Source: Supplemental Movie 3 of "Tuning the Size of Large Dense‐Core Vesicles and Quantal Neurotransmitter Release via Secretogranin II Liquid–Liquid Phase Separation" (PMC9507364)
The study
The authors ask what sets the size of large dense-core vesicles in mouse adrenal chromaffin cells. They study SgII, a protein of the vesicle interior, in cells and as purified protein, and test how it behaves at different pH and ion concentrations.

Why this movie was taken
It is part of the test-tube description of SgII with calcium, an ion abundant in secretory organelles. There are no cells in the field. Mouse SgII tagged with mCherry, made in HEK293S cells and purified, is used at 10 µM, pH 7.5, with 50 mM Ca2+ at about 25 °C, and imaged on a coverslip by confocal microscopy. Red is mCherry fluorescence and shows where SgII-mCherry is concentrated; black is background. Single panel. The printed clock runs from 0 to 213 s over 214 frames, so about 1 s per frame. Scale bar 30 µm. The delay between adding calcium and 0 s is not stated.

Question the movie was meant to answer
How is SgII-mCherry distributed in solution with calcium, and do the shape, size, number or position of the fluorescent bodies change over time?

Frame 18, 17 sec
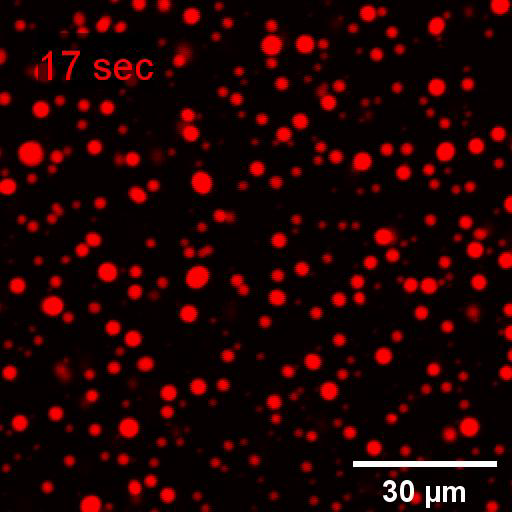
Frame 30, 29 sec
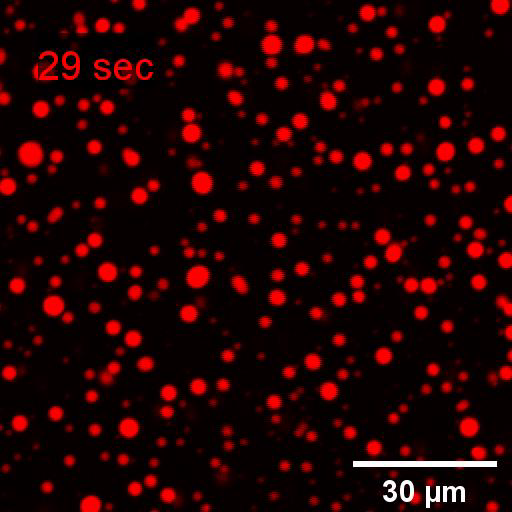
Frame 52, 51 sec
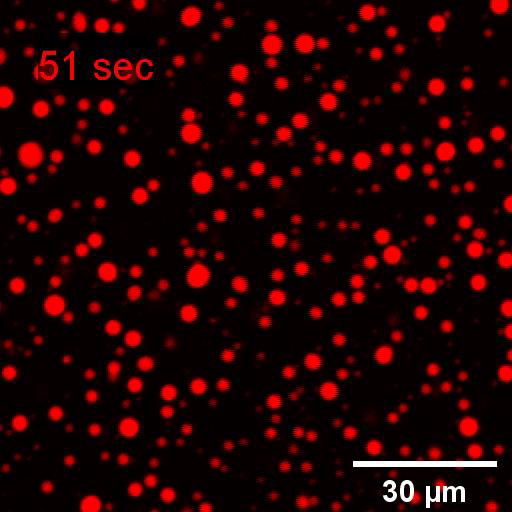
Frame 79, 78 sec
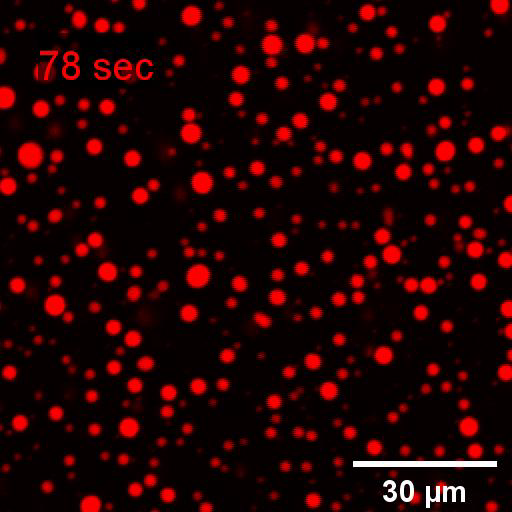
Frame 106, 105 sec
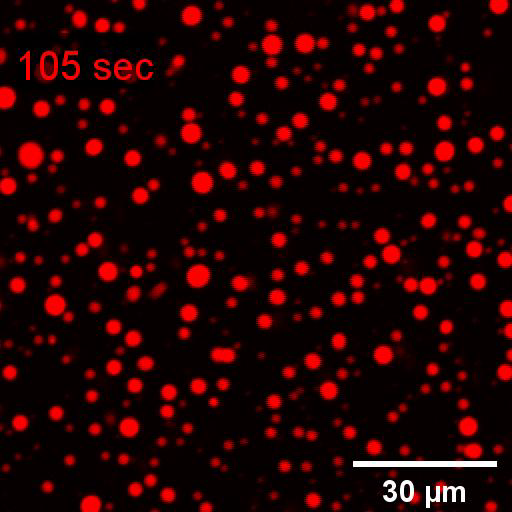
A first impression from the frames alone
Mobile droplets share a direction: they drift rightward and slightly downward while resting droplets stay put. Seen: almost every mobile droplet I could follow between sheet frames moves the same way. One passes the dim rod at about frame 171, goes below the large central-left droplet at frames 183-189 and reaches a resting droplet further right at frame 207. I estimate by eye roughly 25 µm in about 36 s on a nearly straight path. Others do the same at frames 19-31, 31-43, 55-67, 86-104, 122-132, 147-165 and 211-214. A large body also enters at the left edge between frames 31 and 37. The notes describe settling but not a shared direction. Inference: a slow flow (evaporation, thermal convection, or mixing after calcium was added) or sliding down a slight tilt carries droplets across the glass. Stage drift is excluded because resting droplets hold position. If so, the collision rate, coarsening and rise in number partly reflect transport in the chamber rather than an intrinsic property of SgII.

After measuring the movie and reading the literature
Liquid flow carries protein droplets across the glass
In this test-tube movie all 166 far-moving protein droplets we tracked travelled the same way across the glass at about half a micrometre per second, while resting droplets stayed put, so a slow current in the dish (its cause untested) helps bring droplets to the ones they fuse with.

Purified SgII-mCherry with calcium forms round liquid bodies on the coverslip. The paper uses this movie to show that they meet and fuse. What brings them together?

No still, sealed or rotated control exists, so the cause of any motion stays untested. The motion itself is clear. A tracker with no preferred direction found 166 mobile droplets; 166 of 166 headed between -30° and +60° of screen right, at a median 0.58 µm/s. With the loosest selection, 374 of 381 still went rightward. A tracker-free correlation gave about the same velocity. Direction held in every time block and sub-field, while resting droplets moved about 0.2 µm in 200 s. Synthetic drift-free droplets gave no common direction. Across the drift, motion is ordinary Brownian jitter.

Movie S5, to which hexanediol was added, also has one direction, but upward on screen: 96 of 99 tracks in its first minute. That fits a current local to each sample better than a fixed slope of the microscope, although added liquid may drive it there. In the main movie speed does not fade over 213 s, which speaks against leftover mixing. Sliding down a tilt is not excluded: wider droplets are somewhat faster. But the size dependence is shallower than gravity predicts (slope 0.92, blunted by blur) and estimated settling speeds are too low. Evaporation or convection in an open drop is likely, with known currents near 1 µm/s, but this is inference. Evidence that higher droplets move faster is mixed: present between tracks, absent within them.

Mobile droplets slow along their tracks and covered area rises from 14.6 to 19.3%. Of 66 growth events, 33 had a tracked arrival nearby, against 15.8 by chance; the other 33 had none. Six of six inspected events followed an arrival, but I picked these six. Upstream contact at track ends was no more common than in mid-track, so it is no evidence for flow-driven collision. Transport thus contributes to growth here by an unknown share, and settling is needed for the rise in number. The reader's interpretation is partly supported.

Figs 4, 5, 6, S4 and S5 and the text do not mention or plot the drift. The liquid nature of SgII droplets is not in question, and the large truncation differences are probably not due to flow alone. The physics is known and glass effects on condensate sizing have been noted. What is new is only the measured drift in this assay.

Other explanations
1. Sliding down a tilt (about 8%). For: wider droplets are faster, also in the brightest third (rho 0.38, p = 0.005). Against: log-log slope 0.92, not the about 2 expected for gravity (blur blunts this test); brighter droplets are slower; Stokes settling for r = 1.5 µm is only 0.28-0.55 µm/s at assumed excess densities of 50-100 kg/m³, so 0.6 µm/s sideways needs a very steep tilt; S5 drifts about 109° away. Density and tilt were not measured.
2. Residual mixing (about 5%). Against: no decay over 213 s. In S5 added liquid keeps it open.
3. Active or gradient-driven droplet motion (about 2%). Not tested; a pre-mixed sample gives no obvious gradient.
4. Brownian motion only (under 1%): refuted by direction and displacement, though Brownian jitter is present.
5. Stage, scan or registration artefact (under 1%): resting droplets hold position.

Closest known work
Nearest: PMC9682619 (opened), review of evaporation-driven flow in sessile drops. Same: spontaneous directed transport of suspended material, typically 1 µm/s measured. Differs: no protein condensates. Left as new: only the measured drift in this SgII assay.
PMC8423794 (opened): gravity versus evaporation flow in tilted colloid drops; the same two rivals, with solid particles and dried deposits.
PMC7483418 (opened): drying oil-in-water emulsion drops move and coalesce oil droplets; later drying stage, oil.
PMC12291466 (opened): says adhesion to glass distorts condensate size distributions; no drift analysis.
PMC10104779 (not opened; abstract listing): condensate sizes from nucleation and coalescence.
Searches listed no report of this drift for SgII.

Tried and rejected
Shear profile: between tracks, dim and wide droplets are faster, but within tracks there is no such effect (p = 0.11); not claimed as shown. Size-scaling test against tilt: slope 0.92, confounded by blur; lowers tilt without excluding it. Upstream-capture test: 53 of 83 (p = 0.015) but mid-track 73%, so rejected as evidence of flow-driven collision. Fusion between resting pairs: strict detector 0, loose detector mostly low-solidity threshold bridges, never validated; no fraction quoted. Left-right coverage gradient: right half higher throughout, gap narrowing; not interpreted. Full-length MSD is affected by choosing movers and by arrest; direction and correlation are relied on. One script failed on a typo.

